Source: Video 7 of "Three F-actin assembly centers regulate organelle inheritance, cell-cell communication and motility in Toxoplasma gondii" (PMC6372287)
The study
The authors combine disruption or depletion of the three formins (proteins that nucleate and polymerise actin), myosins and signalling enzymes with imaging of a filamentous-actin marker, and test what each does in this single-celled parasite, including in gliding, host cell invasion and egress.

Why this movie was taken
It looks at how an extracellular tachyzoite touches the surface during helical gliding; a companion movie covers circular gliding. Freshly egressed parasites lie on gelatin-coated glass at 37°C and gliding is induced with BIPPO (5 µM), a phosphodiesterase inhibitor. The strain is not stated for this movie. Imaging is label-free Reflection Interference Contrast Microscopy (RICM), in greyscale; contrast reports how close the cell is to the glass, and no actin marker is shown. Single panel, 63x objective, 2 frames per second, printed clock 0.0 to 38.5 s. No scale bar. Numbered white arrows (1 to 6) are added during the movie; their meaning is not explained in the caption.

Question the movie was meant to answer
Which part of the parasite is in contact with the surface during helical gliding, and does this change over time?

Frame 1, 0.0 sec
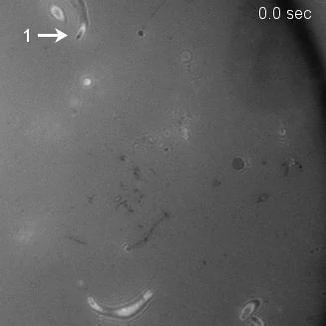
A *Toxoplasma* tachyzoite is a crescent-shaped, polarised cell that moves without cilia or pseudopods. From other work, its apical end secretes micronemal adhesins such as MIC2, which bind the substrate. Beneath the plasma membrane, myosin A, anchored to the inner membrane complex, drives actin filaments and the coupled adhesins rearward, so the cell advances. Formin 1 at the apical tip nucleates much of this actin. BIPPO blocks cyclic-nucleotide breakdown, and the resulting rise in cGMP activates protein kinase G, raising calcium and triggering microneme secretion and motility. In helical gliding the curved body rotates about its long axis as it advances, so its attachments should be made and released in turn. The movie asks where they form and whether they move along the body.

In RICM, membrane close to the glass generally looks dark, and membrane farther away looks brighter or fringed. The parasite at arrow 1 shows a small dark patch at one end of its visible body, so it probably holds the glass there by a limited contact; that this end is apical is my guess. The crescent-shaped object near the lower edge, probably another tachyzoite, is mostly bright with fringes, suggesting that much of it stands off the glass. One frame cannot show whether either is gliding. Dark streaks on the gelatin may be material shed by earlier gliders.

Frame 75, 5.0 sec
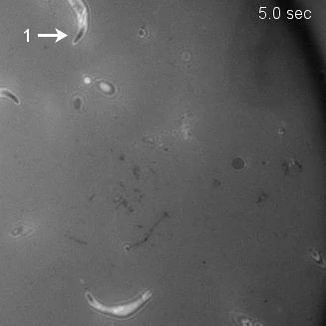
The parasite at arrow 1 is extending its contact with the glass from one end. The small dark patch lengthens along the tapered end over these 5 s as the tip edges forward, while the body behind stays bright and lifted. This supports the guess that the contacting end is apical. The advance is well under a body length, so the cell is probably engaging the surface rather than gliding at full speed. New adhesins delivered near the tip and pulled rearward by actomyosin would lengthen a contact this way, although simple tilting toward the glass could too.

Between 4.0 and 5.0 s another parasite enters at the left with a long dark contact zone near its inward-facing end, which fits front-end attachment in a moving cell.

The lower crescent stays put. Its middle darkens and brightens again, more likely small height changes shifting interference than attachment and release. No full helical turn is visible yet.

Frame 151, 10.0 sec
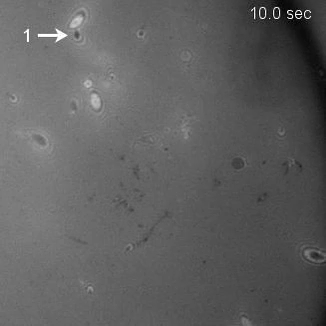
Three tachyzoites now run through the same attachment cycle, a localised contact that broadens and then shrinks to a single point. Parasite 1 holds by its tip until 6.0 s. At 6.5 s its midbody comes down as a second contact behind the tip, and by 7.0 s contact runs through most of the visible body. The rear edge then draws forward while the front edge barely shifts, leaving a spot by 10 s. The left parasite is quicker, falling from a long arc at 5.5 s to a spot by 7.5 s. The lower crescent begins to glide between 5.0 and 5.5 s, sliding along its own curve by roughly a quarter of its length. Its contact is then drawn in from the trailing side, down to a spot by 8.0 s.

Actomyosin probably draws each body over a stationary site until the rear is the last hold, since in other work MIC2 moves to the posterior pole and is then shed [PMC2858701]. RICM cannot see the raised part, so pivoting on the apical tip remains possible. A faint haze and a small fringed spot nearly a body length from parasite 1's hold at 10.0 s could be its raised end coming down. A blurred footprint near the left parasite's spot sharpens from 8 s, perhaps its free end landing again, or another cell.

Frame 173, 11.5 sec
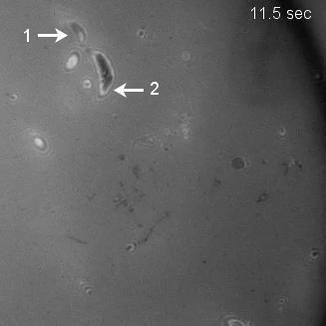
Parasite 1 swings its raised body back down and makes a new front contact about one body length ahead of the old one. At 10.5 s a long crescent joins the spot at arrow 1 to a dark tip at arrow 2, close to where the fringed spot appeared at 10.0 s, with its middle still mostly lifted. By 11.0 s a midbody contact has formed behind the front one and nearly meets it, and by 11.5 s the two make one long footprint. The rear leaves arrow 1 and draws forward, while the front advances slightly and stops.

This order favours the posterior as the last hold, and weakens pivoting on the apical tip. The front probably re-engages with freshly secreted adhesins, after which actomyosin pulls the body over that contact. The landing, done within about 0.5 s of the raised end coming close, is much faster than the glide that follows, so stored bending or twist may help.

By 11.5 s the extreme tip is bright, perhaps starting to lift. The bright oval behind arrow 1 outlasts the landing, so it was probably another cell, not parasite 1's body.

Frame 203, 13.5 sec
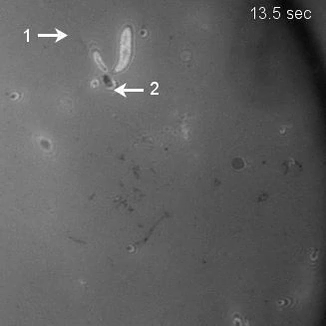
Parasite 1 is releasing its long contact with the glass, much as it did before its last landing. Its footprint shrinks from a broad crescent at 11.5 s to a small dark patch beside arrow 2 at 13.5 s, losing about two-thirds of its length in the first 1.5 s. The rear edge of the contact draws forward while the front edge stays close to arrow 2.

That fits actomyosin pulling the body through a stationary adhesion site, with the apical part lifting out of view and the posterior left as the last hold. The rear peeling up around an anchored tip would look similar here; a new landing ahead of arrow 2 would favour the first reading. A faint dark streak now lies at the old hold by arrow 1, probably material shed there.

The bright crescent now lying beside the patch is probably another tachyzoite standing off the glass: it was already separate while parasite 1's footprint was long. It and a smaller bright body converge on the patch, so collision or tethering could also influence the release.

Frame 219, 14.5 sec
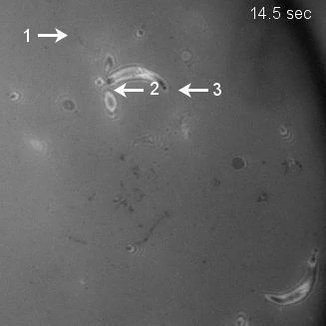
Parasite 1 has begun its next step: it holds the glass at its rear while the front lands about one body length ahead. At 14.0 s a faint fringed spot appears well ahead of the patch by arrow 2. By 14.5 s a dark tip occupies nearly that place, short of arrow 3, and a bright, lifted midbody joins it to the shrunken patch. This landing ahead favours the posterior as the last hold. Fresh apical adhesins probably grip before the old site lets go, giving actomyosin a new site to pull against.

The parasite near the lower right edge behaves similarly: two separate fringed spots become the ends of one crescent as its arched midbody descends, so helical gliders can bridge between two ends.

The bright crescent beside the patch is gone by 14.5 s, so its swinging round could explain the new body, although the spot ahead appeared first. Small bodies still surround the patch; having drawn up to parasite 1 earlier, they are probably tethered sister cells.

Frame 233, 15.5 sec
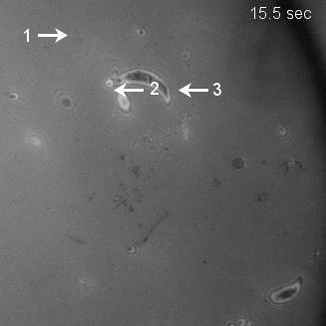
Parasite 1 shifts its hold from its two ends to its middle, then lets go at the rear. By 15.0 s its arched midbody has begun to darken against the glass while the front and the small rear patch both still hold. By 15.5 s contact runs through the midbody toward the front and the rear patch has faded, so the new grip is made before the old one is released, as I suggested earlier.

The cell also slides forward along its own curve by roughly a fifth of a body length, as expected if actomyosin pulls it over the new contact. The extreme tip turns bright, as after the previous landing, so it is probably lifting again. The small bodies are carried forward with the rear, which supports tethering there, though not their identity as sister cells.

The lower-right parasite follows the same order: its midbody darkens while its trailing end draws in and the leading end barely moves. Body twist could help lower the midbody in both, but RICM cannot measure it.

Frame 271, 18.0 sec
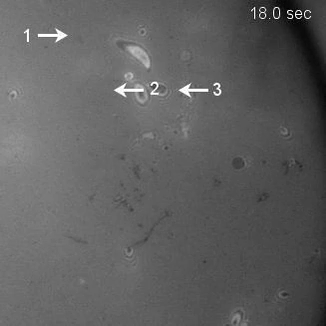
Parasite 1 completes another release, and its hold on the glass narrows from most of the body to one small spot. By 16.5 s the bright front tip has left the glass and the rear edge of the contact has moved well forward. The remaining oval then shrinks more slowly toward arrow 3. Its front edge stays almost fixed while the bodies at its rear follow, which fits actomyosin pulling the cell through a stationary adhesion site until only the posterior holds. Peeling around an anchored front remains possible until the next landing.

The lower-right parasite shrinks to a spot over the same period. A thin line joins its rear to its former hold at 16.0 to 17.0 s. By 17.5 s the join is gone but a short dark streak stays at the old hold, so a membrane thread probably parted and left shed material there.

A hazy body behind parasite 1 sharpens into a bright crescent with a dark far tip by 18.0 s, so it is probably another tachyzoite settling by that tip. It could instead be parasite 1's raised body swinging backward, but the two look separate.

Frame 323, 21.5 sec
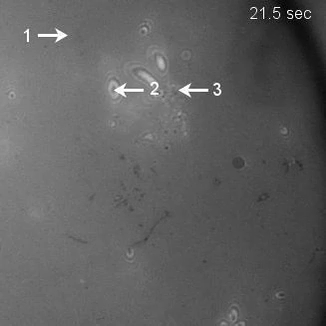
Parasite 1 thins its rear hold almost to nothing before its next landing. The dark spot between arrows 2 and 3 shrinks through 19.0 s and is lost to view at 20.0 s. A faint dark point shows at the same place again at 20.5 and 21.0 s. The printed number 2 covers part of the site, so a very small hold may persist and full release cannot be claimed. Posterior adhesins are probably being released or cleaved there while the apical end has yet to bind.

By 21.5 s a small fringed spot appears one body length from the hold, back on the side the cell came from, probably a raised front nearing the glass. The wait since the hold became a spot is about 3 s, against about 1 s at the two earlier landings.

The neighbouring bodies rearrange quickly. By 20.5 s two bright crescents converge near the hold, and by 21.5 s three bright, fringed bodies stand mostly off the glass. Tethered cells pulling in different directions could have weakened the hold or delayed the landing.

Granular material becomes clearer near arrow 3, perhaps shed membrane or residual-body remnants. The lower-right parasite also fades to a pale ring without a new landing.

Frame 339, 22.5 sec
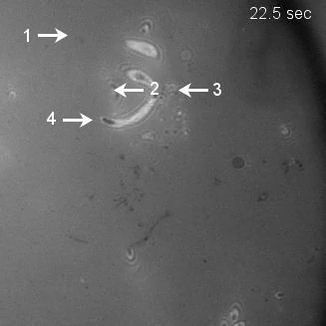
A tachyzoite, most likely parasite 1, lands its front at arrow 4 while its other end is still at the old hold. A small dark tip is down by 22.0 s where the fringed spot had appeared. By 22.5 s its contact has lengthened slightly and the curved body behind has come into view, still bright and lifted. It ends in a small dark point at the site between arrows 2 and 3. Apical adhesins probably bind first, giving actomyosin a purchase before the midbody descends, the order seen in the two earlier landings.

The two ends are as far apart as in the two earlier bridges, which supports the same cell reaching forward from its rear hold. The printed number beside that hold still leaves some doubt. The cell has turned back on its path, so it probably rotated about the hold, although tension from tethered sisters could also redirect it.

The upper neighbour swings away and shows more of its length, still lifted. The oval at arrow 2 vanishes as the crescent appears, so it could be another cell leaving or part of this one reorienting.

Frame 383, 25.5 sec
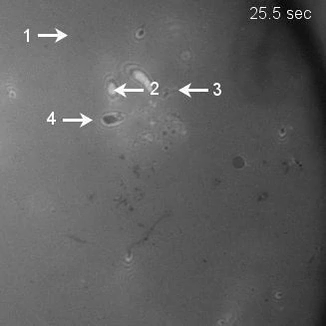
The tachyzoite at arrow 4 converts its front-end hold into a broad contact, then draws it in from the rear. By 23.0 s a second contact has formed in the rear half of the body, separate from the tip. The two merge over the next second, so adhesion does not simply spread backward from the apex. Lowering of the curved body, perhaps helped by twist, probably adds contact alongside rearward adhesin transport.

The rear edge then advances steadily while the front edge barely moves, leaving a small patch at 25.5 s. Actomyosin pulling the cell through a stationary adhesion site, with its front rising out of view, would explain this; peeling around an anchored front remains possible.

The neighbour touching its rear stays behind as they part, arguing against a firm tether between these two. A lifted body reappears near arrow 2 by 25.0 s. It could be this cell's raised front, but a similar spot was there at 23.0 s when the whole crescent was visible, so another cell is more likely.

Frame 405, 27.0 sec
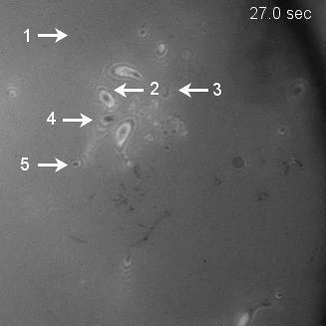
The tachyzoite at arrow 4 starts another step, reaching forward with its front while its rear still holds the glass. Its footprint shrinks to a small dark patch by 26.5 s with little displacement. At 27.0 s a dark tip appears at arrow 5, roughly a body length ahead, and a faint, lifted midbody joins the two. This again supports the posterior as the last hold and weakens peeling around an anchored front, since the new site lies ahead, though angled to one side. Newly secreted apical adhesins probably give actomyosin its next purchase before the rear ones are released; a midbody contact should follow.

A hazy body fans out beside the patch from 26.0 s and is a sharp, separate oval by 27.0 s. Because the bridge is visible at the same time, the oval is probably another tachyzoite settling. The earlier haze could equally be this cell's raised body sweeping round before it landed. The body near arrow 2 remains distinct, supporting my reading of it as another cell.

Another parasite swings along the lower edge, still mostly lifted. The thin dark line beside it could be a narrow contact or a membrane tether.

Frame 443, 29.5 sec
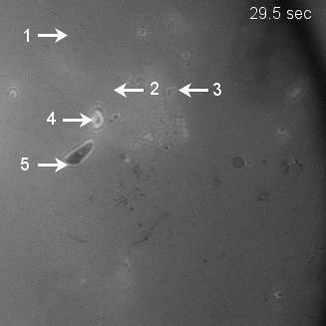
The tachyzoite completes its step from arrow 4 to arrow 5 in the same attachment order as before. At 27.5 s its arched body bridges two dark ends. By 28.0 s a separate contact has formed in the rear half, and by 28.5 s it has merged with the front contact while the last hold at arrow 4 has gone. This repeated two-site pattern suggests that helical curvature or twist lowers the midbody onto the glass, where adhesins coupled to actomyosin can then pull. The rear edge advances through 29.5 s while the front edge of contact stays near arrow 5 and the tip lifts out of view, as expected of a body drawn through a stationary site.

The oval beside the patch vanishes as the bridge completes, which leaves its identity open: another cell leaving, or part of this one's raised body swinging round. The lifted body from near arrow 2 follows the retreating rear to arrow 4, perhaps tethered, though the gap widens slightly. The upper crescent leaves the glass.

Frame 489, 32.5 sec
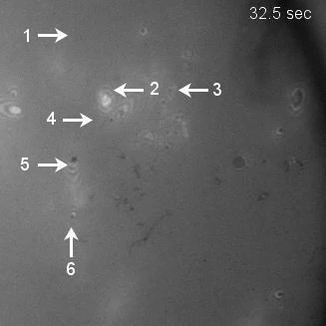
The tachyzoite at arrow 5 repeats its cycle, narrowing its hold to the rear and then swinging its front down at a new site. From 29.5 to 31.5 s the rear edge of its contact draws forward steadily, while the front edge retreats only slightly. Fringes appear ahead of the patch from 31.0 s and by 32.0 s fan out, showing membrane sloping up from the glass into a hazy, raised body. By 32.5 s a tiny contact appears beside arrow 6, about a body length ahead.

Catching the raised body ahead of the patch before its tip lands is the strongest support so far for the posterior as the last hold. Actomyosin probably drives the slow glide, while curvature and twist set the quick landing. Front landings at arrows 4, 5 and 6 come about 5 s apart, and the heading turns at this step.

The lifted neighbour withdraws from arrow 4 toward arrow 2, so the tether I suggested is unlikely to be holding. Its departure exposes a dark dot and short streak at the old hold by arrow 4, absent before the cell came, so probably shed there. Near the right edge, another body's centre switches between bright and weakly dark inside fringes, more likely bobbing near the glass than attaching.

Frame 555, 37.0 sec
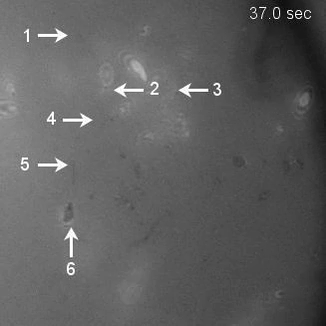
The tachyzoite puts almost its whole length on the glass between arrows 5 and 6, then draws in that contact from the rear. At 33.0 s its arched body bridges two dark ends. By 34.0 s a long midbody contact lies behind the separate front contact, with a narrow bright gap between them, as in the two previous steps. The rear hold has gone by 34.5 s. The rear edge then slides forward steadily to leave a small patch at 37.0 s, while the front edge stays near arrow 6, as expected if actomyosin pulls the body through a stationary adhesion site.

From about 35.5 s a thin dark line is plain where the rear passed, running forward from the old hold by arrow 5. No mark was there before the cell came, and the line stays put as the cell moves on. It is therefore probably shed adhesin and membrane, known from other work to form gliding trails [PMC6611640], rather than a taut tether.

The right-edge body still switches between weakly dark and bright without travelling, so it is probably rocking near the glass. Near arrow 2, a lifted crescent comes into view beside the body there.

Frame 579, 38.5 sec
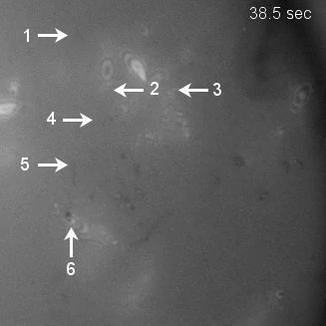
The tachyzoite at arrow 6 ends the movie on its rear hold alone, with its body swinging down toward a new site. Its contact keeps shrinking to a dark spot at 38.5 s, while a hazy, fringed body appears beside it at 38.0 s and sharpens by 38.5 s, reaching about a body length away at an angle to the previous path. As at 32.0 s, this places the raised body ahead of the last contact, favouring the posterior as the final hold. No dark contact has formed at the far end, so the next front landing is not seen.

Across its steps, contact therefore shifts from the front to the midbody and then to the rear. Actomyosin probably drives the slow passage over the contact, while curvature, twist and the single rear pivot probably allow the quick swing and change of heading.

The thin line ahead of arrow 5 stays in place as the cell reorients, supporting shed material.

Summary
The tachyzoite glides helically by making, using and releasing a localised hold on the glass. From other work, micronemal adhesins are secreted apically and pulled rearward by myosin A on formin-nucleated actin. RICM shows only where the cell lies close to the glass. Parasite 1 narrowed its first contact to a spot by 10.0 s and landed its front at arrow 2 by 10.5 s, then toward arrow 3 by 14.5 s. Its hold then became almost invisible around 20.0 s, beside a printed number that partly covers it. A crescent reaching from that site, most likely the same cell, landed at arrow 4 by 22.0 s, arrow 5 by 27.0 s and beside arrow 6 by 32.5 s. Every bridge spans the same distance, about one body length. Each time the arched midbody came down, then the rear edge of contact slid forward while the front edge barely moved, leaving a small patch. That fits actomyosin pulling the body through a stationary adhesion site, with curvature or twist probably driving the landing within about a second. At 38.5 s a raised body swings from the last spot, with no new landing seen.

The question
Contact does change: front first, then midbody, then rear only. The front lands about a body length ahead while the rear still holds (10.5, 14.5, 27.0, 32.5 s, and probably 22.0 s). Midbody contact follows (11.0, 15.0, 23.0, 28.0, 34.0 s), then shrinks from behind to a small patch (13.5, 18.5, 26.5, 31.5, 37.0 s). By contrast, the circling parasite in the companion movie keeps most of its length dark. The movie answers the order clearly for the followed cell, and partly overall. Front and rear are inferred from direction of travel, the hold is hard to see between 20.0 and 22.0 s, and other parasites were followed only briefly. Closeness in RICM does not prove adhesion, force or which molecules act.

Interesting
1. Midbody contact forms separately from the front contact, then merges with it, at each landing (6.5, 11.0, 15.0, 23.0, 28.0, 34.0 s). Body shape may place adhesion sites, rather than adhesins simply spreading back from the tip. Fairly sure of the pattern, not the cause. Combine RICM with labelled MIC2 and an actin marker, and compare parasites with altered microtubules or curvature.

2. The heading changes while the cell holds by its rear (32.5, 38.5 s, and probably 22.0 s, when it turns back), so this hold may act as a pivot. Moderately sure; neighbours could also push it. Track isolated parasites in three dimensions, and test mutants that release adhesins slowly, such as ROM4-depleted cells, which mostly twirl on their posterior ends [PMC2858701].

3. Dark marks stay on the glass at former rear holds: near arrow 1, by arrow 4, and as a thin line ahead of arrow 5 from about 35.5 s, with a similar streak behind the lower-right parasite from 17.5 s. The marks at arrows 4 and 5 were absent before the cell came, so shed adhesin or membrane is likely. Fairly sure they are deposits, not what they contain. Stain for SAG1 and MIC2 after RICM, with and without blocked adhesin cleavage.

